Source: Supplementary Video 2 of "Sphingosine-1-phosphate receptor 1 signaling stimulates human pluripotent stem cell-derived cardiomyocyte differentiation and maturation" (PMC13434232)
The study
The authors differentiate human pluripotent stem cells into cardiomyocytes in flat (2D) culture by switching WNT signalling on and then off. They test what sphingosine-1-phosphate (S1P), a lipid found in serum, and its receptor S1PR1 do in this process.

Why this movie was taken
To compare cultures with and without lactate enrichment, a published strategy intended to purify and mature cardiomyocytes. It is a bright-field movie with no fluorescent marker. The supplement lists control, S1P-treated and SEW2871-treated cells (SEW2871 is a selective S1PR1 agonist). Clips appear one after another, one field at a time, with the condition printed at top left; "Lac-" and "Lac+" presumably mean without and with lactate enrichment. The first label is Control Lac- and the last is SEW2871 Lac+. The supplement gives a 200 µm scale bar, but none is visible in the first or last frame. The stem cell line, culture day and frame interval are not stated for this movie; many frames are duplicates.

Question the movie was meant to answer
How do cell morphology and any spontaneous contraction (extent and location in the field) compare between treatments, with and without lactate enrichment?

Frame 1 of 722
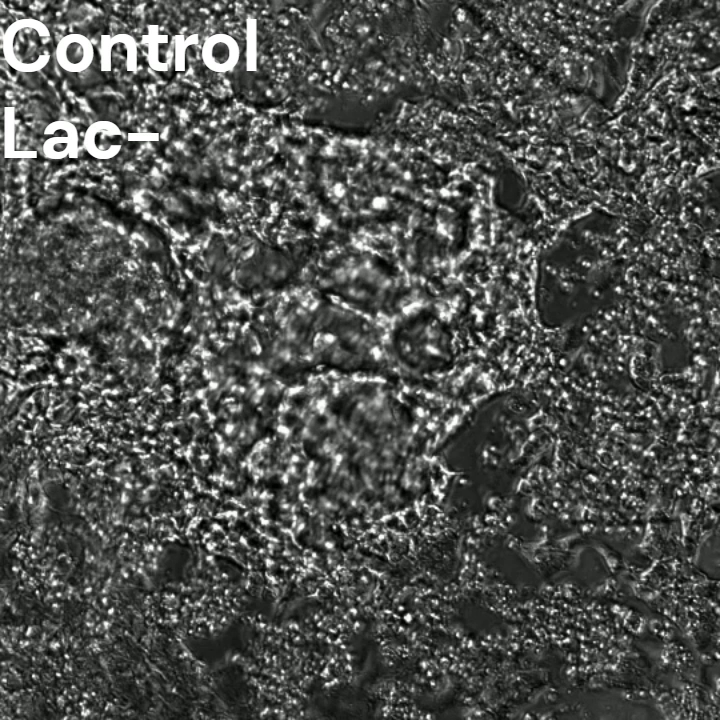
These human pluripotent stem cells have been pushed through mesoderm toward heart muscle by switching WNT on, then off. The resulting cultures usually mix cardiomyocytes with stromal and other non-muscle cells. In a cardiomyocyte, spontaneous depolarisation brings in calcium, which triggers further release from internal stores and lets myosin pull on actin in the sarcomeres; gap junctions pass the excitation on, so connected cells beat as a sheet. Lactate enrichment, typically done with little or no glucose, exploits metabolism: cardiomyocytes can oxidise lactate through pyruvate, whereas many glycolysis-dependent cells starve. The comparison asks whether S1P, or selective activation of the Gi-coupled receptor S1PR1 by SEW2871, changes the tissue that forms and how much of it beats, before and after that selection.

Here the untreated, presumably unselected control has grown into a dense, uneven layer. Cells pile into thick mounds through the middle, where overlapping bodies blur one another, and thin into a finely granular sheet around them. Smooth-floored openings interrupt the sheet, either bare substrate or very flat cells. The many small refractile bodies could be rounded or dying cells, debris or granules. Without a marker, morphology cannot identify the cardiomyocytes, and one still cannot show beating; rhythmic displacement in later frames would.

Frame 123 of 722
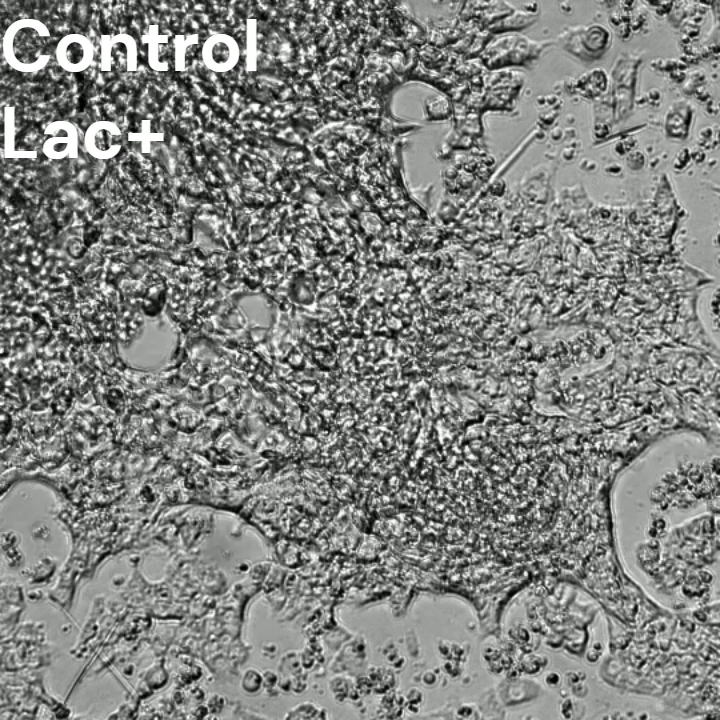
The control sheet without lactate shows no clear beat: its mounds, openings and granular regions hold their positions at the moments sampled. Either few cardiomyocytes here are contracting, or the beats are too small, too local or too brief to appear at this spacing, so a quiescent field does not mean an absence of heart muscle.

The movie then cuts to a different, lactate-enriched field, so the contrast is between cultures and not a transformation of these cells. Here a dense, coherent sheet survives beside cleared ground, where rounded cells and granular clusters lie scattered, probably dying or detached. That fits starvation of cells that cannot live on lactate, though uneven seeding or peeling could also leave gaps. The sheet's edges bow inward as smooth arcs between anchored points, as expected when actomyosin tension pulls on a connected layer, and a few thin, straight strands cross the gaps. Whether the surviving sheet is cardiac, or beats, cannot be judged from this one frame.

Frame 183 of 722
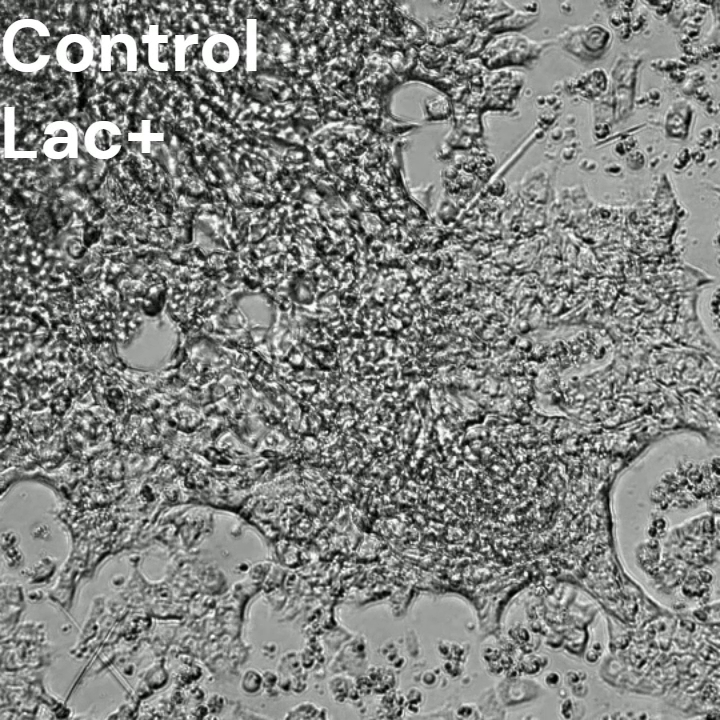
The lactate-enriched control sheet contracts once, weakly, near the end of this interval, so it probably does contain working cardiomyocytes. It lies still until about frame 171. The dense left and central tissue then shifts, and the displacement peaks around frames 177–181, reaching only about 0.3% of the field width. It has fallen to roughly half or less by frame 183, fastest just after the peak. That brief stroke and return is what a pulse of calcium, sarcomere shortening and relaxation would produce.

The tissue does not slide as one piece. Different regions move in different directions, converging on the middle of the sheet and on the dense patch above the lower openings while the tissue between is stretched, and the left edge peaks slightly after the centre. Some opening rims are tugged with it, whereas the thin outer sheet, the lower free margin and the rounded cells on the cleared ground barely move. Stage drift would carry those too, and a focus change would not give such organised convergence.

The small, patchy motion suggests that contracting cells are sparse, weak or held by non-contracting neighbours. One beat cannot separate these, nor measure how pure the surviving sheet is.

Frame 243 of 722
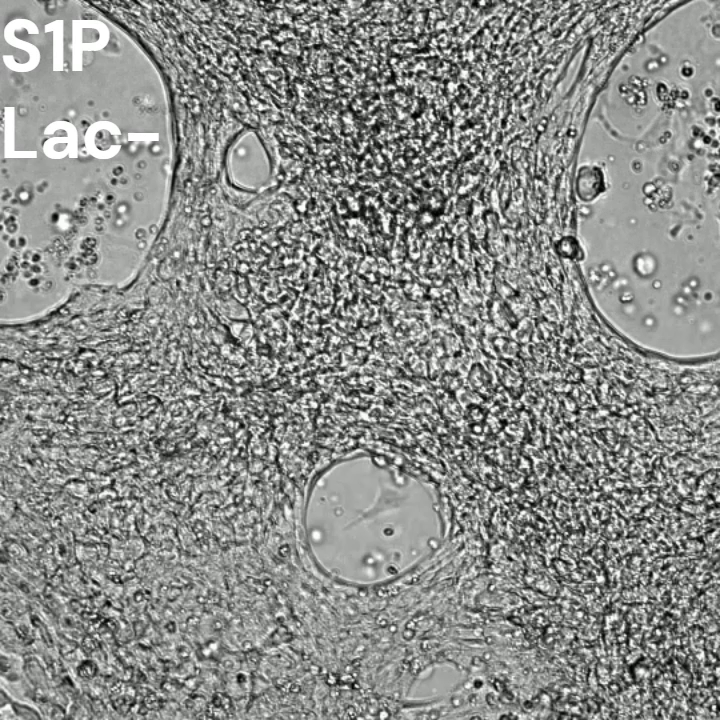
The lactate-enriched control sheet finishes relaxing after its single weak contraction and does not beat again: the left and central tissue creeps the last fraction of the way back to its starting position, then stays still to the end. A fast recoil followed by a slow tail fits sarcomeres letting go and stretched, viscous tissue settling. The long quiet stretch suggests infrequent or irregular pacing here, though the clip is too short to tell.

The movie then cuts to a separate S1P-treated culture without lactate enrichment. Its cells form a broad, continuous sheet interrupted by large, rounded openings. Elongated cells run along the edges of these openings and through the tissue between them, while a thicker, more crowded mass occupies the middle. Smooth, curved margins with cells aligned alongside suggest a well-connected layer under actomyosin tension. S1P could contribute, since in other cells it drives Rac-linked spreading and adhesion through S1PR1 and Rho-linked contractility through S1PR2 and S1PR3. Seeding density or choice of field could equally explain the difference from the unselected control. The aligned cells may be cardiomyocytes or stromal cells, and this single moment cannot show whether they beat; rhythmic tugging at these margins would be informative.

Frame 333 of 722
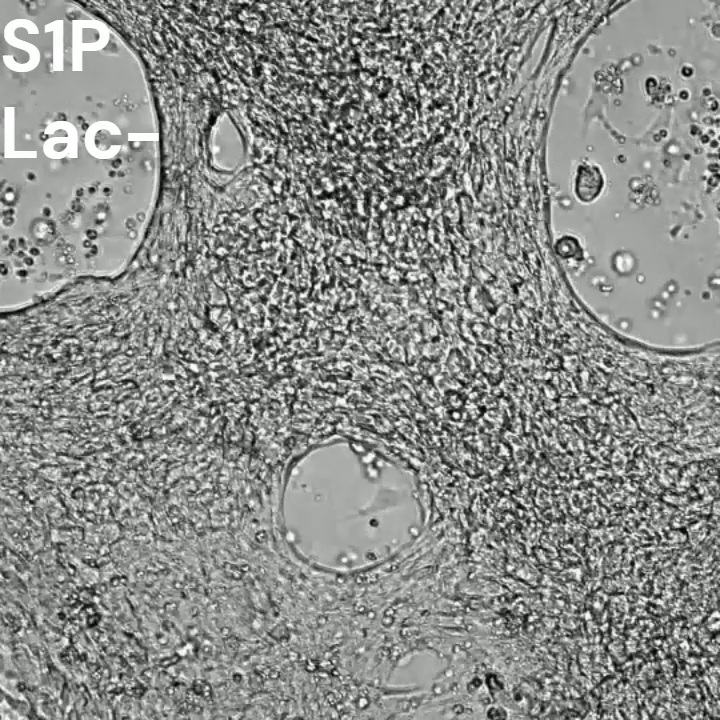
The S1P-treated sheet is beating strongly and repeatedly, the first field-wide contraction in this movie, so this culture without lactate enrichment contains functioning cardiomyocytes. The tissue between the two large openings swings sideways by about a tenth of the field width and returns, once about every 42 movie frames, carrying the smaller openings with it, while rounded cells and debris on the cleared ground stay put, which rules out stage drift. The tissue also deforms: the small opening beside the crowded mass rounds up as the sheet swings one way and narrows as it swings back, and the bridge widens and narrows with it. The lactate-enriched control moved once, and far less.

Movement shared across the field fits gap-junction-coupled cells contracting together, but non-muscle cells could simply be dragged along, and the strongest pull may come from outside the field. The rim of the larger opening slides over stationary cells, so this part of the layer is probably only loosely attached, which would enlarge the motion. Without a frame interval the absolute rate is unknown, and one field cannot show that S1P caused the difference from control.

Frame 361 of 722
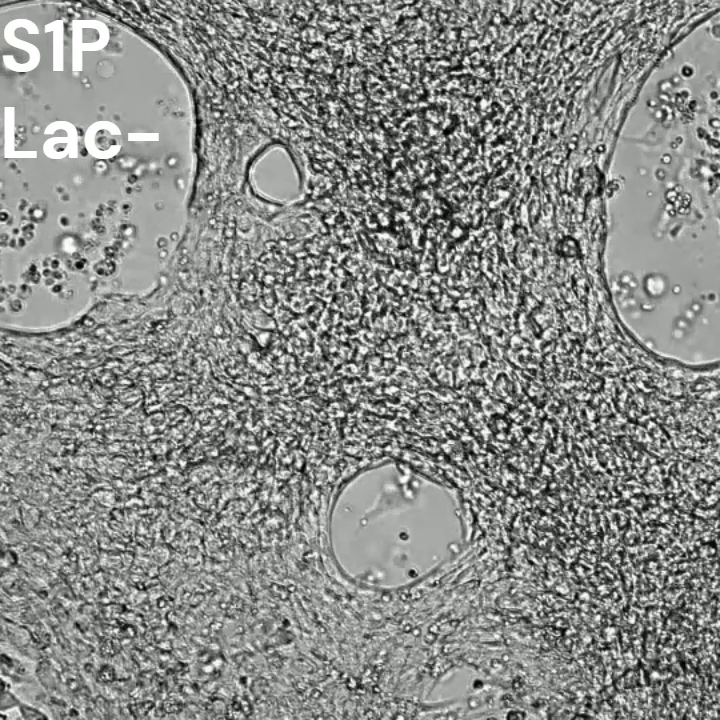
The beating sheet goes through the second half of another cycle and reaches its far extreme just as the interval ends. First the bridge between the two big openings narrows: the rim on the far side from the small opening moves inward while the opposite rim barely shifts. Then the whole sheet sweeps steadily toward that far side, the bridge widens, and the small opening changes from tall and narrow to broad and rounded. The sheet reaches the same position at the turning point of its earlier cycles, so it looks like the end of a normal swing with its return cut off, not a lasting displacement.

Because the two rims do not move in step, the tissue is strained and not just carried, as expected when cardiomyocytes shorten unevenly or tug on softer neighbours. The sweep could be active shortening outside the field or elastic recoil as contracted cells relax, since displacement alone does not reveal which position is rest. The two directions take similar numbers of frames, so speed does not identify the power stroke either. The advancing tissue again passes over stationary rounded cells, supporting loose attachment there.

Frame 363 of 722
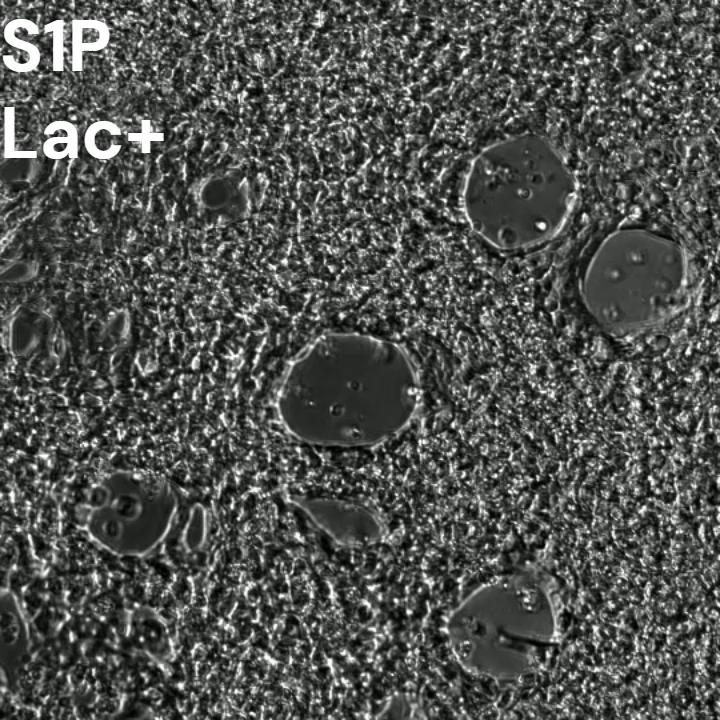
The S1P-treated clip without lactate ends before the displaced sheet returns, and the movie cuts to a separate S1P-treated, lactate-enriched culture. Its cells form a dense, nearly continuous layer broken only by scattered, mostly rounded openings, unlike the broad cleared ground in the lactate-enriched control field. If lactate selection worked, a largely intact layer would fit a culture already rich in cardiomyocytes able to burn lactate. S1P could also have protected cells, since in other cell types S1PR1 supports survival through Gi, PI3K and Akt, and that might spare non-muscle cells too. Heavier seeding, incomplete selection or choice of field would look the same.

The smooth, rounded rims suggest connected cells pulling fairly evenly around each gap. Fewer long, aligned cells border these openings than in the previous field, possibly reflecting loss of stromal cells, but the different illumination and contrast make cell shape hard to compare. Whether this sheet beats needs later frames; rhythmic deformation of the rims would show it.

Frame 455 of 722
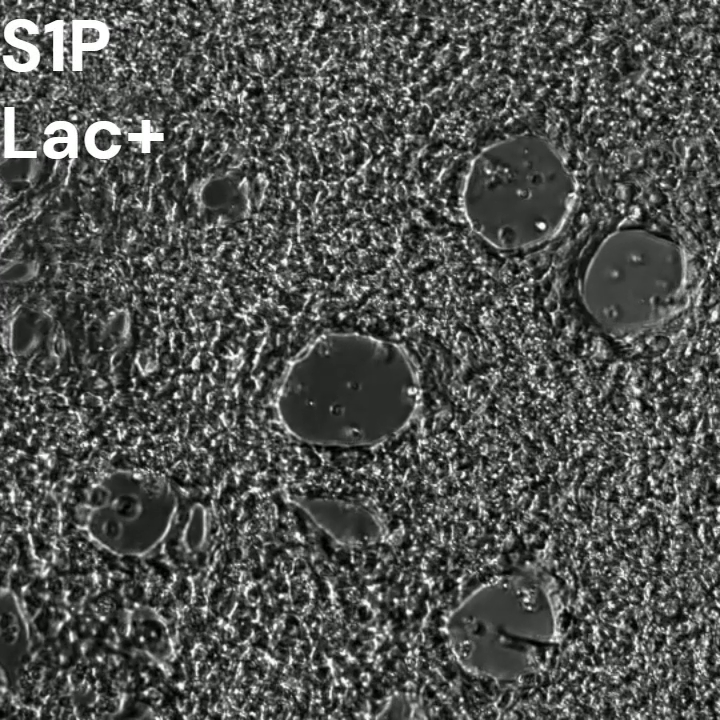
The S1P-treated, lactate-enriched sheet is beating, so functional cardiomyocytes are present after the enrichment step. The tissue sweeps toward the pair of large round openings, returns to nearly the same position, and does so three times at an even spacing of about 31 movie frames, as expected when calcium release and reuptake alternately engage and relax the sarcomeres.

The sheet also strains. In every beat the tissue around the round pair moves first, and that around the small opening follows several frames later and slightly farther, by nearly 5% of the field width; the lower-left corner hardly moves. The layer between the small opening and the round pair therefore stretches a little and then shortens, while the central opening widens slightly. Stage motion would shift everything equally. Pulling probably starts near or beyond the round pair, with the intervening layer either shortening in turn or being dragged after it.

Specks on the central opening's floor move with the tissue, so a thin cell or matrix film probably spans it. Shared movement fits electrical coupling, but passive dragging means it cannot measure purity. The lactate-enriched control moved once, by a few pixels at most, although one field each cannot establish an S1P effect.

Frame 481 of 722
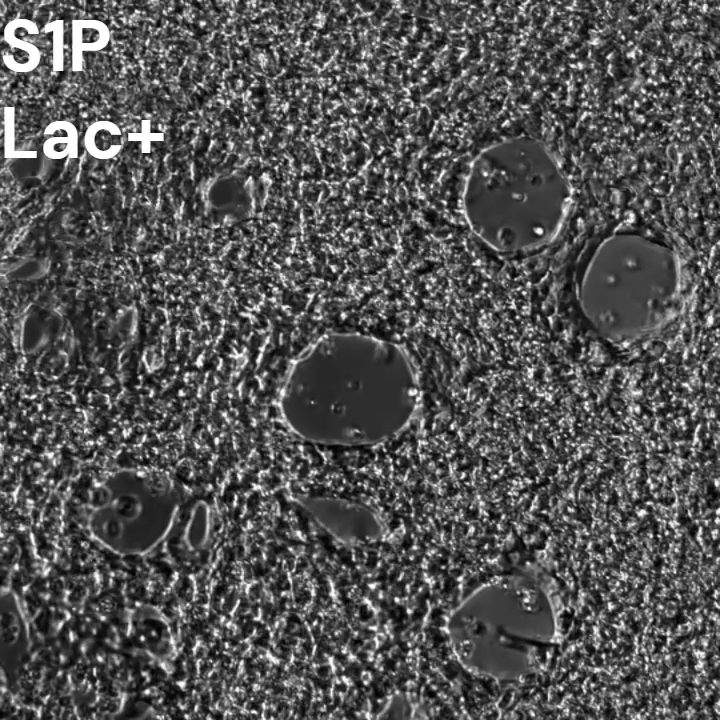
The S1P-treated, lactate-enriched sheet goes through one beat with the same staggering as the beats before it. The tissue around the round pair sweeps away from the small opening first and is already turning back while the small opening is still travelling after it. The layer between them stretches slightly, then shortens. By the end, the round pair has returned and slightly overshot, but the small opening is still displaced and creeping back.

The repeat of this order from beat to beat means that it belongs to the tissue and is not a sampling accident. A wave of excitation passing through gap junctions could produce it, but so could mechanical lag in soft tissue dragged from one side. Calcium imaging would separate the two.

Around the small opening, the outward sweep takes fewer frames than the return. That fits rapid calcium-triggered force followed by slower relaxation as SERCA and sodium–calcium exchange clear calcium and the tissue recoils. Around the round pair the two strokes take similar numbers of frames, so the asymmetry is local and may come from how the tissue is coupled instead of from calcium handling. The lower-left openings again barely move, so they are probably better anchored or farther from the contracting cells.

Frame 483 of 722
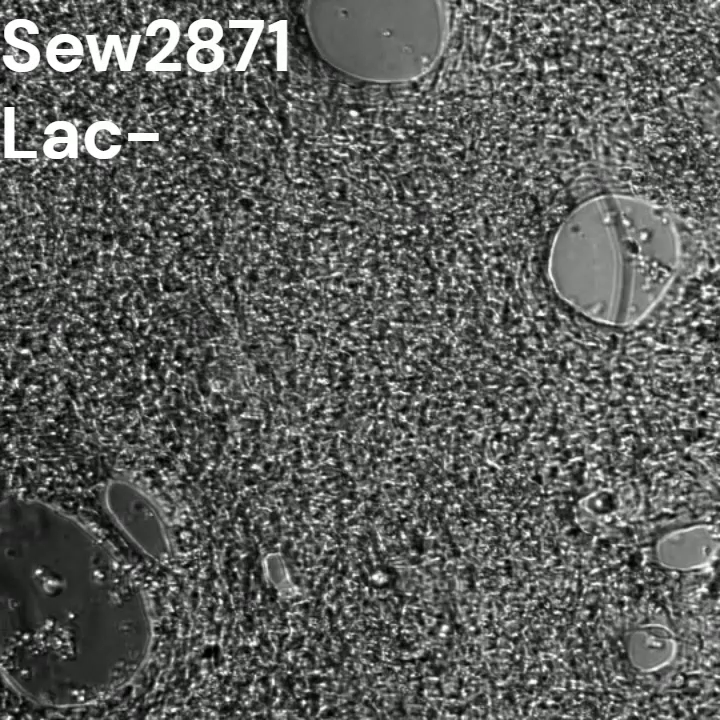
The S1P-treated, lactate-enriched clip ends, and the movie cuts to a separate culture given SEW2871 without lactate enrichment. Its cells form a dense, almost continuous layer with a few smooth-rimmed openings, more like the S1P-treated fields than the patchy unselected control. Because SEW2871 activates S1PR1 but not the other S1P receptors, a genuine resemblance would suggest that S1PR1 signalling through Gi, perhaps via Rac-linked adhesion or Akt-linked survival, is enough to favour such a sheet. Seeding density and choice of field remain alternatives.

The layer appears to be under tension: a narrow bridge of tissue separates the largest opening from a stretched oval one, and fibrous texture curves around some rims. Clusters of rounded cells or debris lie within the largest opening. The fine texture cannot be read as smaller cells without a scale bar, nor can it identify cardiomyocytes. One moment cannot show beating; cyclic strain of that bridge would.

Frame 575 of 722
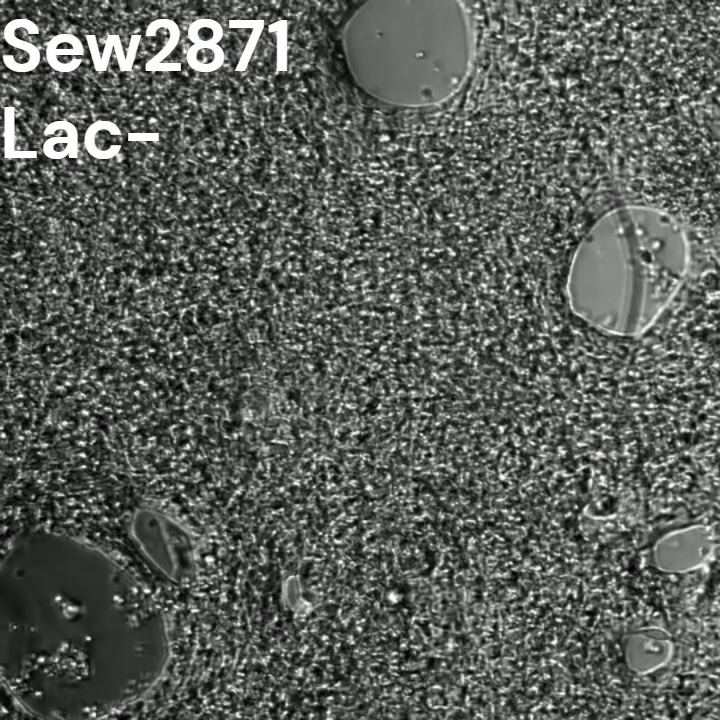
The SEW2871-treated sheet is beating without lactate enrichment, so it contains functional cardiomyocytes. Tissue across the upper and left parts of the field sweeps toward the lower right, springs back close to its starting position and sweeps again, a third sweep being near its peak at the end. The cycles are about 36 movie frames apart, which fits repeated sarcomere shortening and relaxation.

The whole layer takes part, but not in step. Tissue on the left travels 7–8% of the field width; openings near the lower right edge travel about two thirds as far and lag by roughly a quarter of a cycle, still moving up and left while the rest is already sweeping down toward them. The layer between therefore shortens and lengthens in each beat. Both larger openings in the upper half narrow at peak displacement, a fold develops across the stretched oval, and the small pocket near the lower right repeatedly squeezes and reopens. Active shortening probably occurs within this field, although outside pulling on unevenly anchored tissue could contribute.

The delay could be conduction between cardiomyocytes or mechanical lag. Selective S1PR1 activation is compatible with beating here, but one field cannot show it increased beating.

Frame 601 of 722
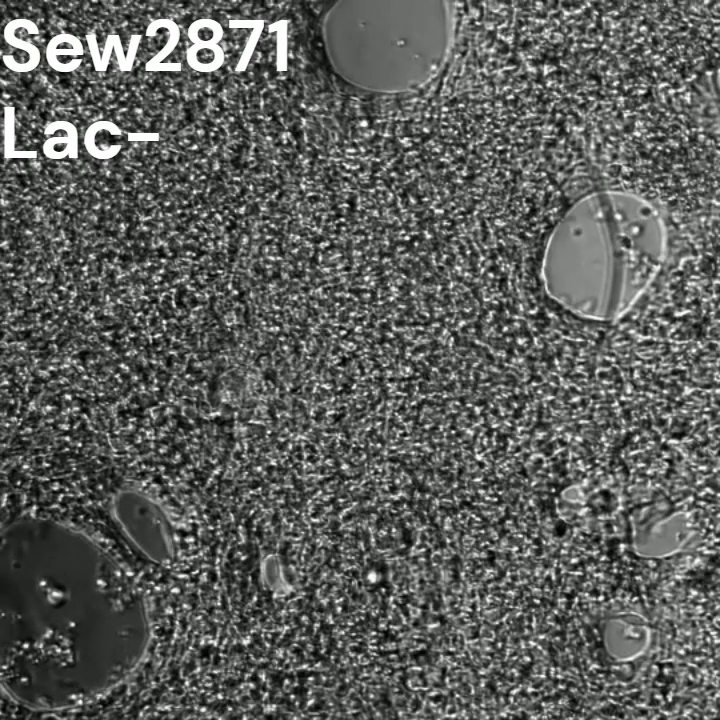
The SEW2871-treated sheet recoils from one sweep and starts the next. The upper and left tissue lingers at its displaced position, then springs quickly back toward the upper left. The fold across the small oval opening disappears, and the pinched pocket near the lower right reopens, as expected if sarcomeres relax and stretched tissue releases stored tension. The return takes fewer frames than the sweep that precedes it, however, so it could instead be the active stroke; bright-field displacement does not say when myosin pulls.

The lower-right openings barely follow at first, so the layer between lengthens. They then travel up and left almost as far as the rest. As they do, the upper and left tissue begins sweeping back to meet them: the layer shortens again and a fold creeps over the rightmost opening. Because the two sides move out of step, a shifting stage cannot explain the strain. Each region turns at much the same places as in earlier beats, so there is no sign of net drift.

This repeated convergence strengthens the case for active shortening within the field. The delay could reflect conduction between cardiomyocytes or mechanical lag.

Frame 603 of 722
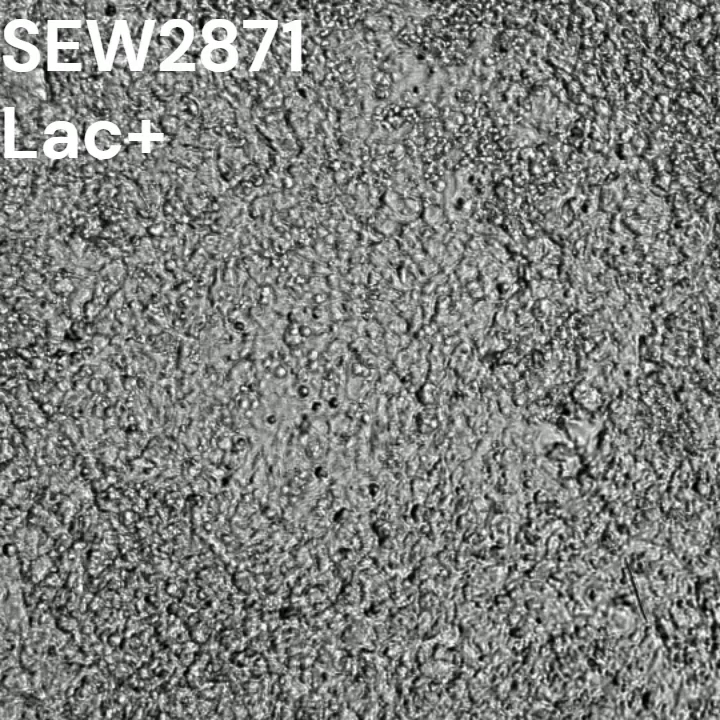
The SEW2871-treated clip without lactate ends as its layer is shortening again, and the movie cuts to a separate SEW2871-treated, lactate-enriched culture. Here the cells cover almost the whole field in a dense, bumpy layer, with none of the large, smooth-rimmed openings of the previous field and none of the broad cleared ground of the lactate-enriched control. If selection worked, so much cover would suggest that many cells were already cardiomyocytes able to burn lactate. S1PR1 signalling through Akt could also have helped cells survive, including non-muscle cells, and incomplete selection, heavier seeding or choice of field would look similar.

Smoother patches, where the layer probably thins to flat cells, carry scattered round bodies that may be dying cells, debris or vesicles. The lack of openings could mean firmer attachment or less net tension, but one frame cannot separate these. It cannot show beating either, and without free rims, a beat would have to appear as neighbouring patches shifting cyclically against one another.

